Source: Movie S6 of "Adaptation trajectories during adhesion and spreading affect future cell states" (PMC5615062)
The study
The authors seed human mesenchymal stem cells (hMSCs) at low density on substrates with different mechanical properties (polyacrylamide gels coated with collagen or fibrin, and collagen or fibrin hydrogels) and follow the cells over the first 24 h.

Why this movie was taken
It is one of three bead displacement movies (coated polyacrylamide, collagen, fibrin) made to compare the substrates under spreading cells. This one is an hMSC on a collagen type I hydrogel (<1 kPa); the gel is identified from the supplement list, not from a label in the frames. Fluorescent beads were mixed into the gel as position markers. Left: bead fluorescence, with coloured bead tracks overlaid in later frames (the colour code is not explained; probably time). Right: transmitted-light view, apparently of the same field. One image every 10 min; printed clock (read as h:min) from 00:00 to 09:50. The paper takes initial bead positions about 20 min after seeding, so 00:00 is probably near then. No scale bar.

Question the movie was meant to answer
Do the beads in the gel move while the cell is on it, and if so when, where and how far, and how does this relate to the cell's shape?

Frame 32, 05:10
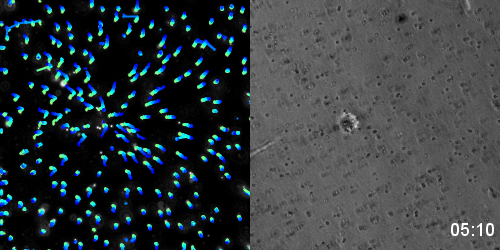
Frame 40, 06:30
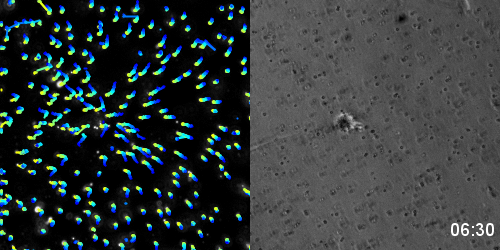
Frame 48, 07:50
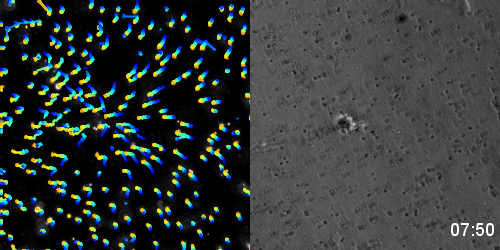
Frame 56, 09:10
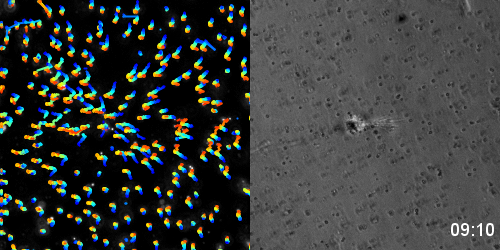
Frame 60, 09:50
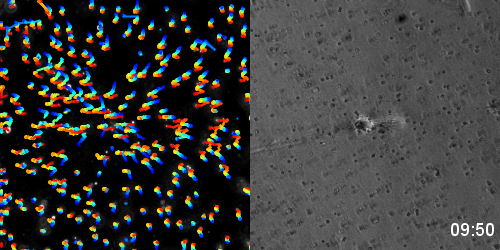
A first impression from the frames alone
The cell polarizes away from the side that had pulled on its gel. Frames: gel and cell are drawn toward the neighbour's side from about 04:20 to 07:10; an unstable lobe appears on the opposite side from about 06:00-06:30, and a fan grows there from about 08:00, roughly along the same line. Established knowledge: cells often extend toward stiffer or tensed matrix, but pulling on cell-cell adhesions in frog mesendoderm sets protrusion opposite to the pull. Inference: tension through collagen, without visible cell contact, may define a rear and so a front on the far side, or slackening of the pull after 07:10 may release protrusion. A second cell beyond the opposite edge, or chance, could also explain it.

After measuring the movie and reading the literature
Stem cell protrudes away from one pulling neighbour
One stem cell on collagen sent out its lasting protrusion roughly away from a neighbour that had pulled the shared gel, but gel on the protrusion side had also begun to move toward that edge of the view, so this single case cannot show that the first pull set the direction.

What cannot be tested comes first. This is one cell, no pull was imposed or released, and the second source is cut off by the frame. Whether either pull caused the protrusion is untested.

What is seen: the cell is round on collagen for over six hours and draws gel in from all sides. From about 04:00 a neighbour's process enters on the left, and gel and cell shift toward it until about 07:10; the left strip moves about 3 px after drift removal. A small lobe shows at lower right from 06:30 and is gone by 07:40. A lasting fan grows rightward from 07:50, about thirty baseline SDs in its sector. The first reader's order of events holds, with a later lobe onset.

The interpretation is not supported, for three reasons. First, the fan side was not free of pull. Gel near the right edge starts moving toward that edge at f44-48 (07:10-07:50), robust to window size, and a granular object appears there at 08:20. I infer a second contractile cell. The fan's angle (-8 to +4 deg) does not decide between that point (+5) and the direction opposite the left process (+17). Second, the left pull held through 08:20, after fan onset, so release did not start the fan. Third, the one S3 collagen cell scored first sent a sustained process toward its neighbour.

Several results go against my own reading. The lobe came before any measurable right pull. The fitted convergence point is at the right edge only at f44-48; at f48-54 it lies inside the field. In S3 other processes point to no visible neighbour, an earlier transient was at 270 deg, and neighbour pull was not measured. In S7 the first process points away from the visible round neighbour, though that neighbour's pull was not measured.

So in 1 of 1 cell the fan follows a two-sided pull: spreading along that axis or toward the right source is 0.45, unrelated direction 0.45, a tension-defined rear 0.07, release 0.03.

Known work covers the likely kind: hMSCs on fibrin orient to neighbours (PMC2711623), and macrophages on collagen go to a pulling source (PMC6478854). Opposite-side protrusion in pulled frog tissue (background knowledge; model abstract PMC11360141) needs cell contact. The source paper reports deformation before protrusion but, in what I could open, nothing on direction and neighbours; supplement images could not be opened. What is left as new is one time course, of low interest without a controlled one-sided pull on many isolated cells.

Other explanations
(a) Chance or intrinsic direction, 0.45. For: n = 1, the lobe failed at -23 deg and the fan differed from it by 15-27 deg; S3 has processes in directions without a visible neighbour. Against: fan close to the axis joining both sources. Not excluded.
(b) Left pull defines a rear, front opposite, 0.07. For: pull from about 05:10 precedes the lobe at 06:30, and no left protrusion appears; S7's first process is away from its visible neighbour, though no pull was measured. Against: S3's cell protruded toward its neighbour; published guidance by pulled matrix is mostly toward the source; a second source existed by fan onset; lobe 41 deg off axis.
(c) Slackening releases protrusion, 0.03. Against: left displacement stays at -3.0 to -3.3 px through f51, after fan onset. The raw rightward turn after f47 is mostly whole-field motion.
(d) Artefact. Drift inflates the apparent left pull at f32-38, but the field remains non-uniform after subtraction. Oblique shading could hide a small left protrusion. Rejected for the fan.
(e) The fan itself moves the right gel. True at f54-60, and possibly part of the inward convergence at f48-50. It cannot explain motion toward the right edge at f46-48.

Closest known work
PMC2711623 (opened in passages), nearest: hMSCs and fibroblasts on strain-stiffening fibrin deform the gel over hundreds of microns and hMSCs orient to neighbours without contact. Differs: fibrin, fixed-time orientation statistics, no time course of a first protrusion. Left as new here: only one time course on collagen with pull on one side, then both, before a fan.
PMC6478854 (opened in passages): on collagen, macrophages move toward a contracting cell or pulling microneedle. Differs: macrophages, toward the source; its discussion cites fibroblast orientation toward or away from pulling and pushing needles.
PMC11360141 (abstract only): cohesotaxis model in Xenopus mesendoderm; needs cell-cell contact.
PMC13279283 (abstract only): front and back programmes activate each other inside a cell; no neighbour's pull through matrix.
No title or abstract returned by the eight searches described matrix tension without contact setting a front on the far side.

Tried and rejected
Outline segmentation merged beads with the cell; replaced by sector brightness. The first PIV run failed on a library argument. Raw displacements rejected for the slackening test because of drift. A second cell pulling before the lobe was looked for and not found: right bin -0.09 to 0.19 px per 20 min at f32-42, -0.16 to 0.18 with other windows; the same measure detects the left and later right pulls. Convergence fitting gives only partial support to a right-edge source. Bead-channel tracking not done because the overlay hides beads. Pull by neighbours in S3 and S7 not measured. S1 and S2 not opened.

